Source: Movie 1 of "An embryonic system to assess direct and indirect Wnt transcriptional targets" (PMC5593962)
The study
The authors set up a Drosophila embryo assay for gene expression changes caused by Wnt signalling. They use embryos laid by mothers mutant for three maternal-effect genes, bicoid, nanos and torsolike, which provide anterior, posterior and terminal patterning signals respectively. In this background they switch different parts of the Wnt pathway on or off and measure transcription.

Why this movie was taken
It is part of the basic description of the triple-mutant embryos. It is a single-panel, greyscale, transmitted-light time-lapse (the supplement says phase contrast) showing one embryo. There is no fluorescent marker, so grey levels reflect only how light passes through the sample. No Wnt manipulation is mentioned for this movie; whether the embryo also carries the Gal4 driver used elsewhere in the study is not stated. The file has 61 frames. The frame interval, total duration, age at the start and scale are not given, no clock or scale bar is visible in the frames supplied, and the embryo's orientation is not labelled.

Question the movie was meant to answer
How does an embryo lacking these three maternal patterning inputs develop over time, as seen in its overall form and tissue movements?

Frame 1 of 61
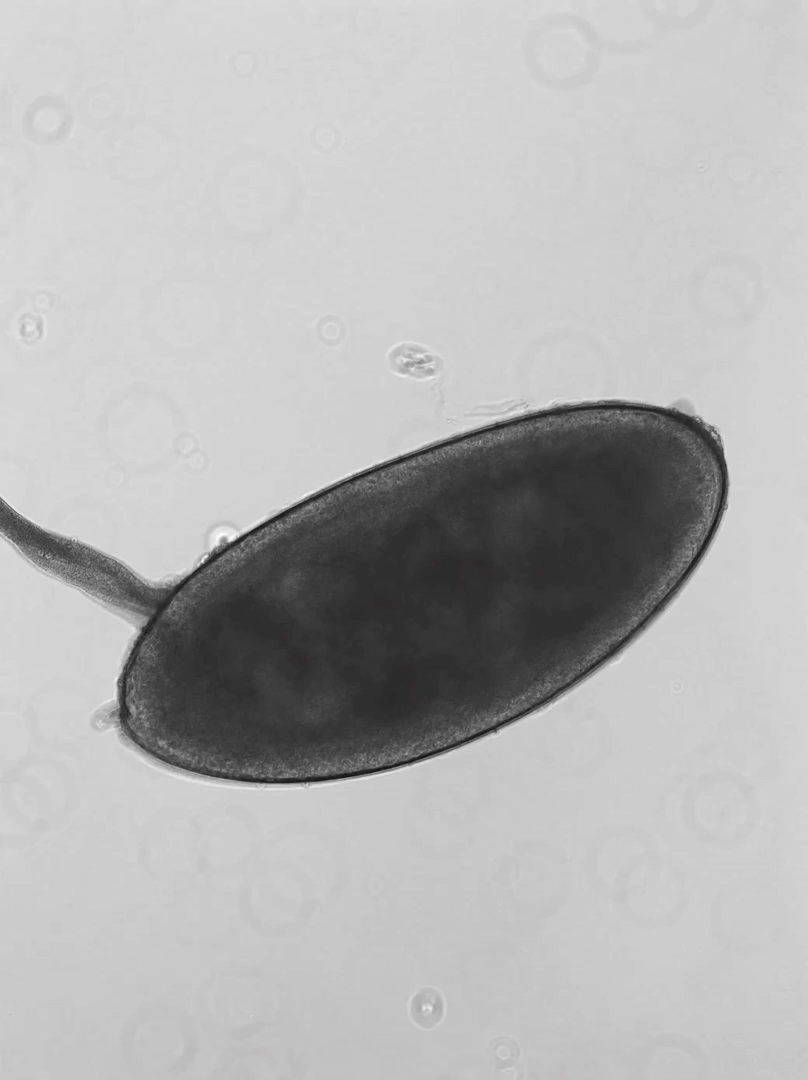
This is a *Drosophila* embryo in its eggshell, at a stage when nuclei normally divide in a shared cytoplasm, move to the surface and are then walled off as a single sheet of cells around the yolk. Opaque yolk fills the core, and a paler, finely granular layer of yolk-poor cytoplasm lines the whole surface. I see no cell outlines, furrows or pole cells, so the embryo is probably still syncytial, although individual nuclei cannot be resolved and its exact age is uncertain.

The eggshell supplies the axes: the dorsal appendage and the small micropyle-like projection mark the anterior end, and the appendage's side is dorsal. The ovary built this polarity independently of the three missing genes.

Normally, Bicoid patterns head and thorax, Nanos permits abdomen formation by blocking maternal Hunchback translation, and Torsolike enables Torso signalling at both poles. These inputs set up the regional gene expression that drives head formation, posterior midgut invagination and germband extension. The mother's dorsoventral system should remain intact, so from other work I would expect ventral mesoderm to fold inward while axis-dependent movements fail. The movie tests which movements survive. At present the rim looks similar at both poles, but that is also normal this early.

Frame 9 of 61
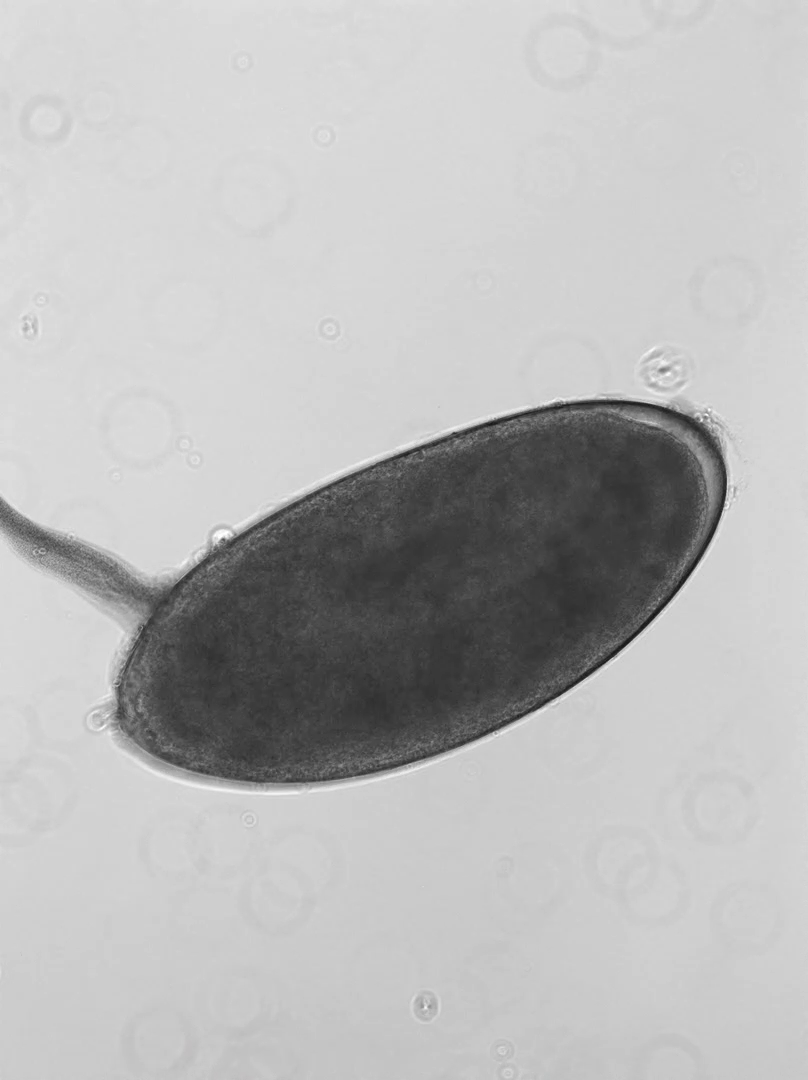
The embryo is pulling its surface away from both ends of the eggshell, most clearly at the posterior. A thin crescent of clear fluid opens there by frame 3, reaches its full width, about 3% of the egg's length, by frames 4–5 and then holds steady while it spreads round to the dorsal side. At the anterior a smaller wedge opens from frame 3 on, cloudy and holding small rounded bodies rather than clear. Wild-type embryos also retract at the poles during early cleavage, so these spaces fit a syncytial embryo and are probably not a mutant defect. The likely cause is contraction of the actomyosin cortex with fluid moving into the perivitelline space.

Inside, the blotchy yolk has become more evenly granular and the pale rim less distinct, suggesting that yolk and cytoplasm are being remixed. In wild type, cortical contractions drive flows that spread nuclei along the axis (PMC10645513); that may be happening here, but a focus change could contribute. No pole cells come into view in the posterior space yet. Loss of Nanos alone does not prevent pole cell formation, so either the embryo is still too young or they lie out of the focal plane.

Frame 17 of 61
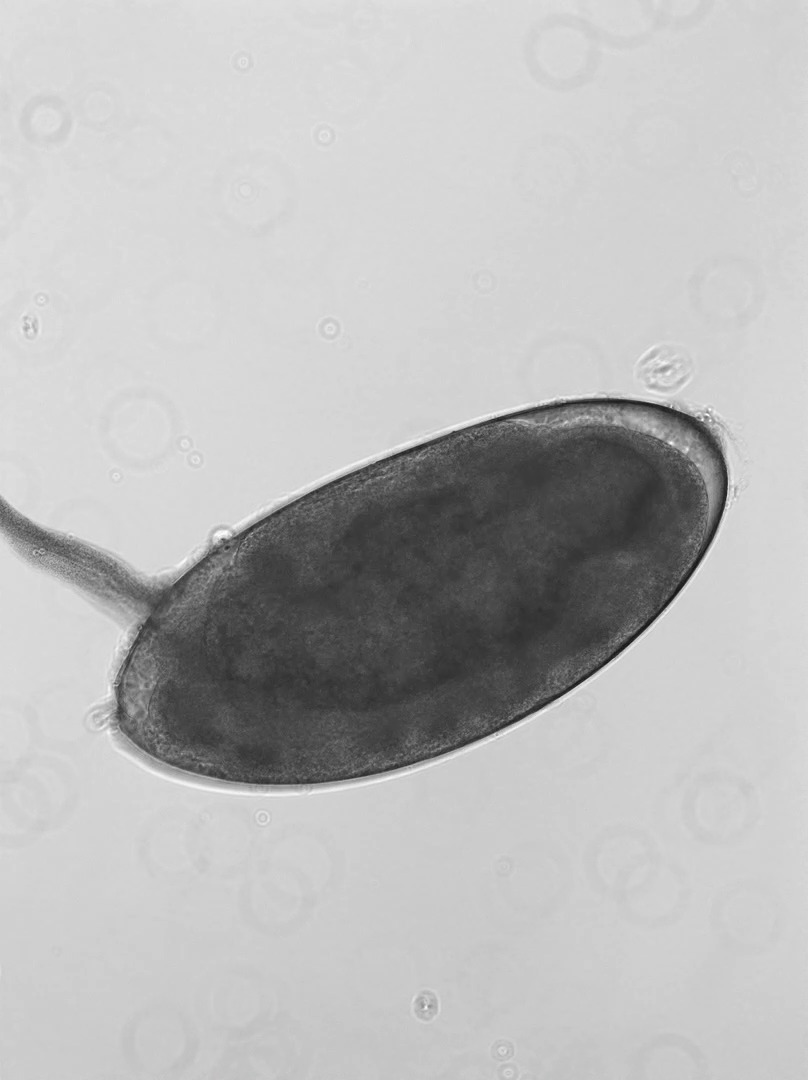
The embryo is separating yolk from a thickening outer layer, and this looks more like tissue reorganisation than further syncytial mixing. From about frame 12 the yolk draws into a central mass, and by frame 17 a dark, curved edge divides it from a broad paler zone along the ventral and posterior-ventral side. That zone is probably yolk-poor cellular tissue, perhaps ectoderm with internalised mesoderm, as expected if dorsoventral patterning is intact. I cannot see a ventral furrow or cell outlines, so yolk contraction within a still-uncellularised embryo remains possible.

At frame 11 a small cluster of rounded bodies comes into view in the posterior space. At frame 12 similar bodies lie further dorsally, and afterwards only bright, uneven material is seen along the posterior-dorsal surface. Their place and shape suggest pole cells slipping over the surface, though shed cells or debris would look similar. The posterior-dorsal surface itself retreats further from the eggshell, and the gap lengthens toward the anterior. The cloudy cap at the anterior tip has turned paler too. I see no tissue folding in at the posterior and moving forward along the dorsal side, consistent with lost terminal signalling: torso-like mutants fail to invaginate the posterior endoderm, and their posterior pole does not move dorsally (PMC4636290).

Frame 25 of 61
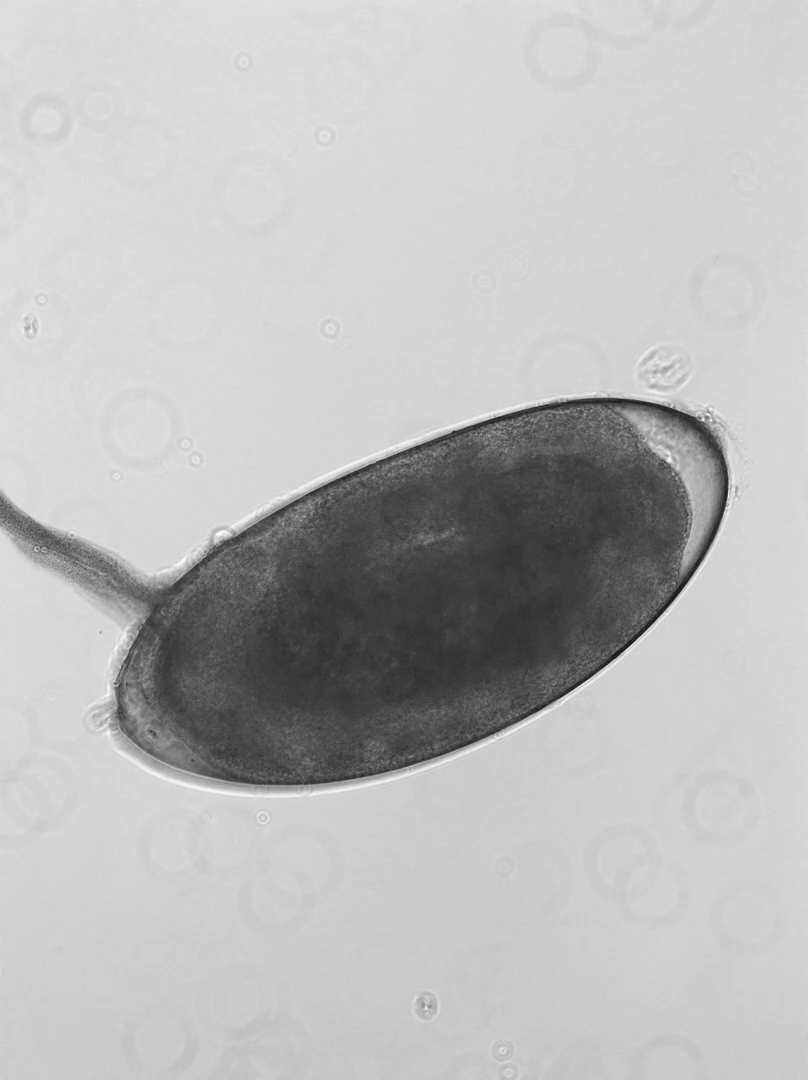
The embryo is now reshaping its surface layer around a more compact yolk, whose dense area shrinks by about a quarter and darkens. The dorsal-posterior outline first dents inward (to about frame 21), then granular, yolk-poor tissue fills the dip and by frame 25 lies against the eggshell. The clear space, now confined to the posterior pole, begins to widen again from frame 23. The posterior-ventral pocket of pale tissue becomes less distinct as the rim evens out.

A pale slit, elongated along the body axis, appears beneath the dorsal surface around frame 19 and sinks inward by about a sixth of the embryo's depth by frame 25. The ventral edge of the yolk barely moves meanwhile, so this is probably a local inward movement of dorsal material, a fold or cleft, rather than the whole embryo rolling inside its shell. I cannot link it to ventral furrow invagination. Around frames 18–21 dorsal texture also drifts toward the posterior and ventral texture toward the anterior. That is opposite to germband extension, in which the ventral germband runs to the posterior and turns forward dorsally.

The anterior space also widens and clears ventrally. The sustained remodelling favours a cellularised, gastrulating embryo, though cells remain unresolved.

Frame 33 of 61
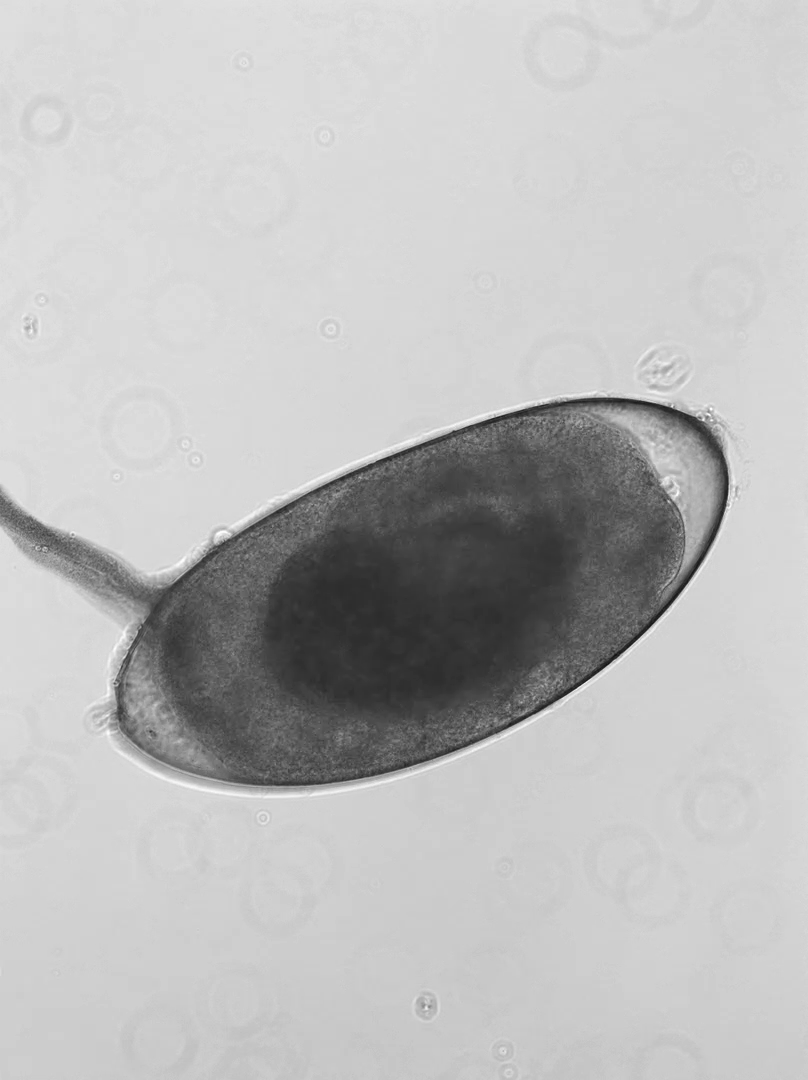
The embryo is concentrating its yolk into a compact central mass while yolk-poor material, probably cellular tissue, occupies more of both ends. The dark core withdraws about twice as far from the posterior as from the anterior, and its borders sharpen. In wild type the midgut eventually encloses the yolk, but loss of terminal signalling should remove most endoderm, so a thickening ectoderm and mesoderm probably squeeze the yolk here. Contraction of the yolk sac itself could contribute.

The tissue circulates around this core. Dorsal texture slides toward the posterior by roughly 5% of the egg's length, while ventral texture slides toward the anterior by about 3%. No tissue advances from the posterior along the dorsal side; the drift runs the opposite way to germband extension, probably because shortening and thickening tissue pulls the surface unevenly.

The slit fades at frame 26, then returns as a longer arc along the dorsal side of the yolk and rises slightly back toward the dorsal surface. A boundary or cleft between folded tissue and yolk is now more likely than a chance parting of the yolk.

The anterior space widens, and small rounded bodies become clearer on the posterior surface. They may be extruded dying cells, or pole cells left outside because no posterior midgut pocket carried them in; the movie cannot distinguish these.

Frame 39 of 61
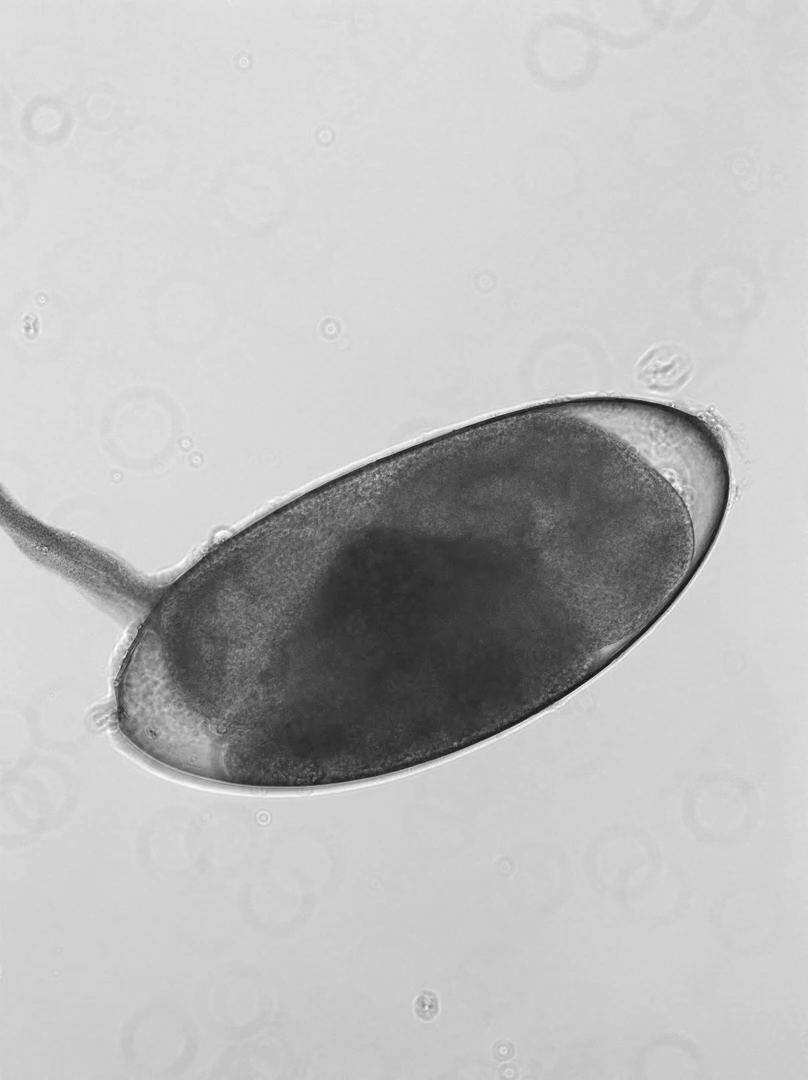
The embryo abruptly loses the separation between its central yolk and the ventral surface. Until about frame 37 the yolk stays compact beneath a pale ventral layer. At frame 38 that layer turns coarsely granular near the anterior, and by frame 39 yolk lies almost directly against the eggshell along much of the ventral side, ending in a rounded lobe at the anterior space.

Two explanations remain open. The embryo may have rolled or twisted inside its shell, bringing a thinly covered yolk face into view; in wild type, stretched amnioserosa leaves yolk close to the surface. Alternatively, a weak epithelium may have parted and let yolk out under pressure from the surrounding tissue. The local onset and the yolk's changed shape make simple rigid rotation insufficient, but I see no definite tear.

The posterior outline also rounds out, while the small bodies remain outside it. Nothing here resembles ordered germband extension: this shift is rapid and centred on the yolk.

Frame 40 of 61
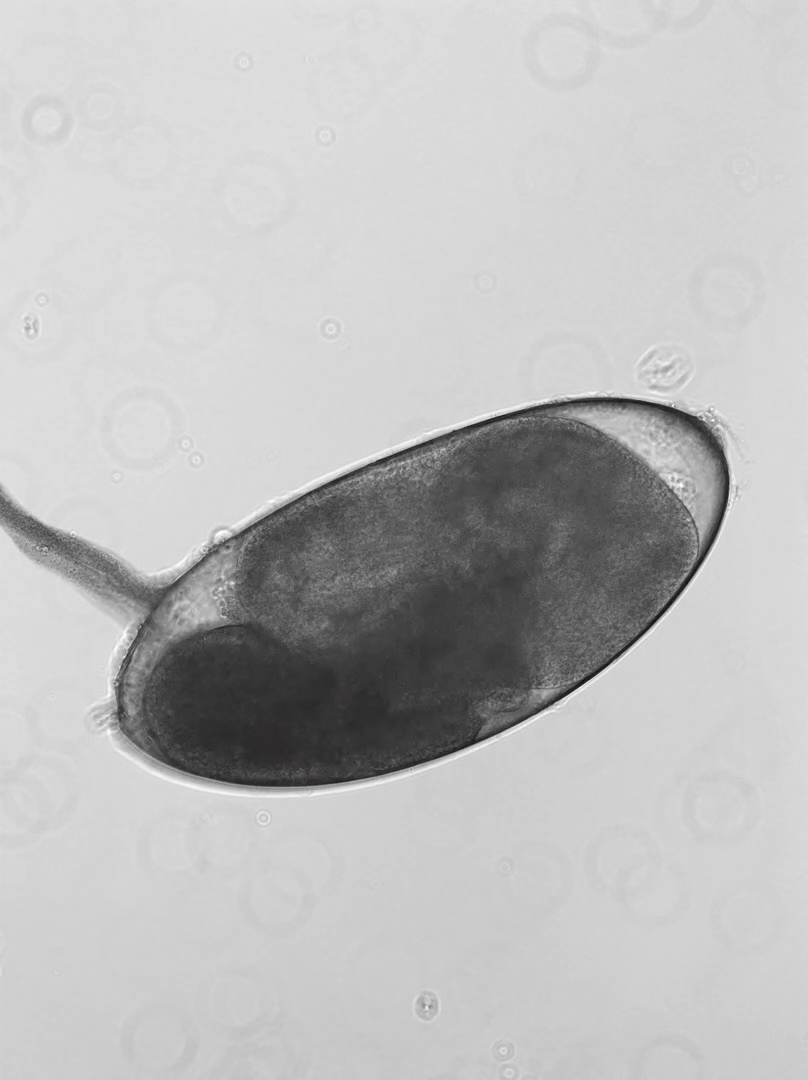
The embryo is pushing its yolk out of the body as a large lobe, within a single frame interval. The small ventral bulge of frame 39 now fills the anterior-ventral end of the eggshell, while the paler tissue above it rounds up and withdraws from the anterior tip. The central yolk thins into a band still joined to the lobe, so yolk has moved between compartments. This favours extrusion over the simple rolling I kept open at frame 39.

The driving force is probably contraction of the surrounding tissue, or a sudden release of pressure once a weak covering gave way. The lobe's smooth edge suggests that yolk-cell membrane or a stretched epithelium, perhaps amnioserosa, still holds it; no rupture is resolved. If it is amnioserosa, the embryo may have rolled earlier, putting its dorsal face against the shell's ventral side.

A notch with granular material opens at the lobe's posterior edge, possibly marking the epithelial margin. Small rounded bodies, perhaps shed cells, lie against the retracted anterior tissue.

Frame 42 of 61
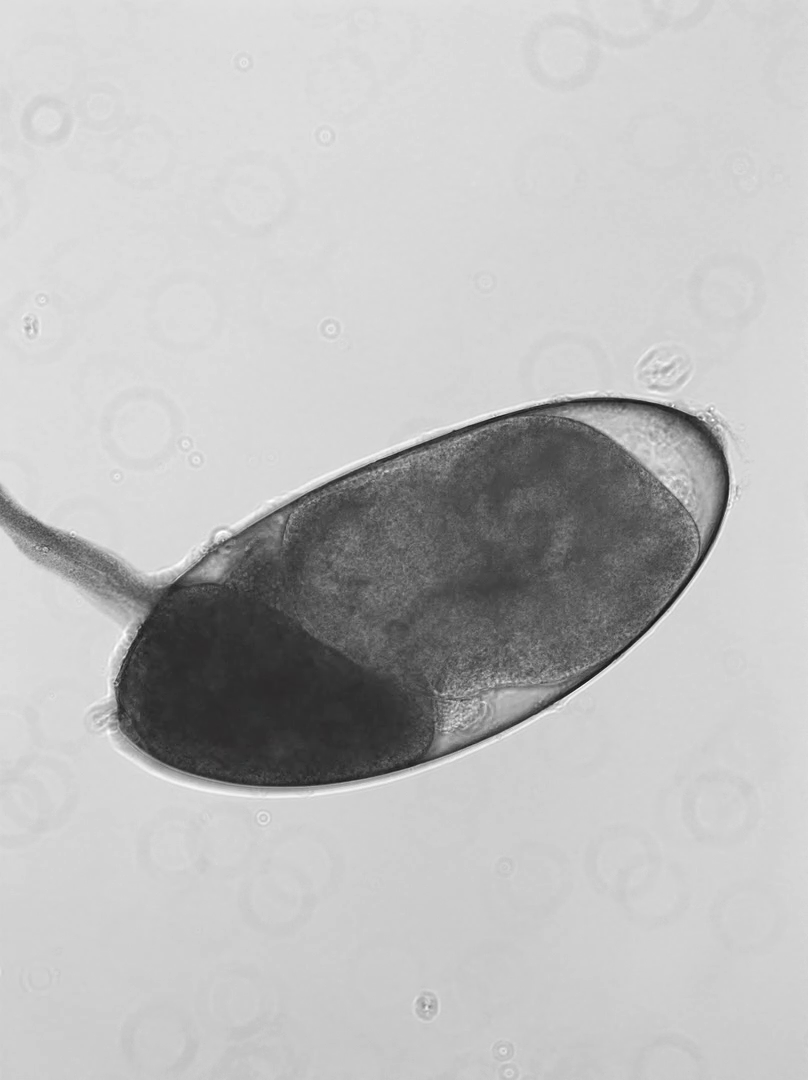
The embryo is sorting itself into two bodies: a yolk sac at the anterior end of the eggshell and a compact, yolk-poor tissue mass behind it. At frame 41 the yolk band leaves the core and joins the lobe, which spreads dorsally across the front of the tissue. By frame 42 the lobe has pressed against the anterior shell, and its rear edge has drawn forward, opening a fluid-filled cleft on the ventral side. Actual transfer of yolk now makes rolling alone untenable: the sac covers nearly as large an area as the compact core did before, so most of the yolk has moved.

The yolk keeps a smooth, rounded edge and does not disperse into the fluid, so membrane or a thin epithelium probably still contains it. Contraction of the tissue or of this covering could drive the rounding. Intermediate-density material bridges the two bodies dorsally, and a granular cluster, perhaps shed or marginal cells, sits in the cleft.

In the posterior tissue, the pale arc that had lain along the dorsal side of the yolk curls into a tight C, probably a fold or internal layer rolling up once the yolk no longer holds it open. Without an enclosing midgut, which terminal signalling normally helps specify, little may hold yolk inside.

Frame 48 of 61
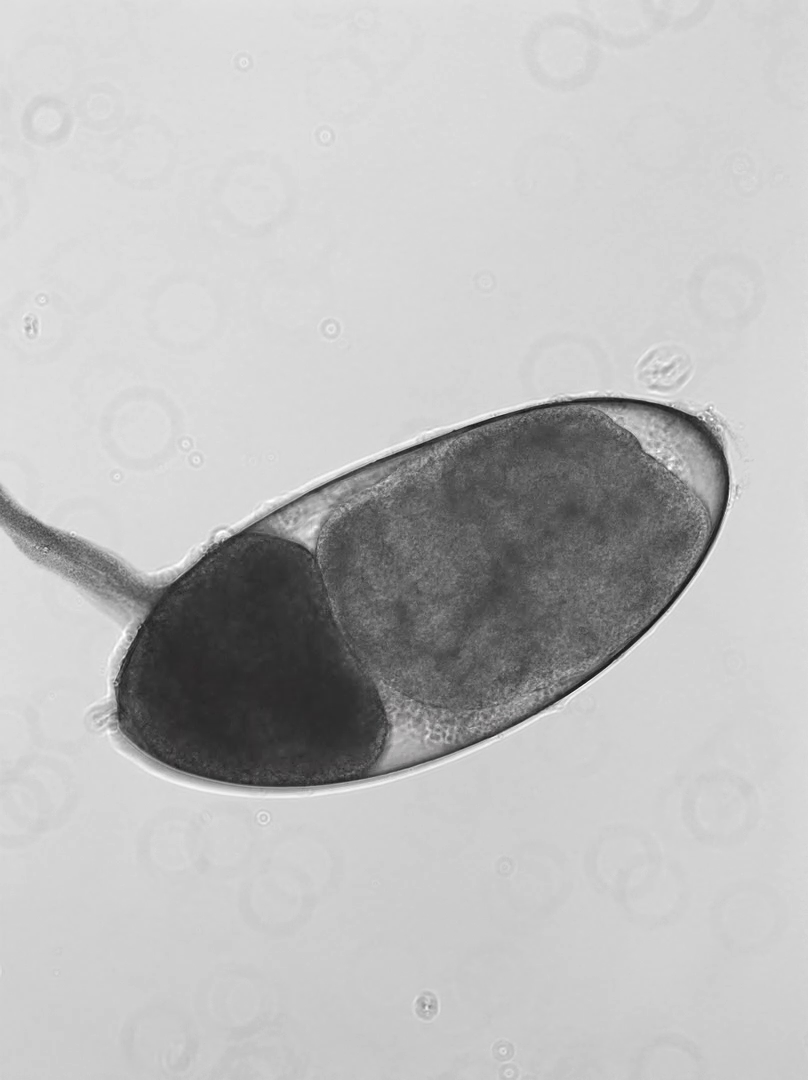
The embryo now holds its two-part form, with an anterior yolk sac against a rounded tissue mass, and the sac keeps changing shape. By frame 43 yolk replaces the paler dorsal bridge, so the sac spans the front of the tissue, and its border with the tissue then smooths. At frame 47 the sac indents and bulges dorsally, with a smaller dent on its ventral side, then rounds out again by frame 48. From frame 44 its area stays nearly constant. This reversible change, without yolk spilling, supports an intact covering and suggests actomyosin contraction in the yolk membrane or a thin epithelium, although pushing by the tissue is possible.

The tissue's front becomes convex. Inside it the pale curl of frame 42 closes toward a ring at frame 43 and then fades, while a dark streak lengthens through the middle of the mass, from further folding or from rotation of the mass. More small rounded bodies collect in the ventral cleft and dorsal space, probably shed, perhaps dying, cells. No segmental furrows or head–tail differences emerge, as expected without the three axial inputs.

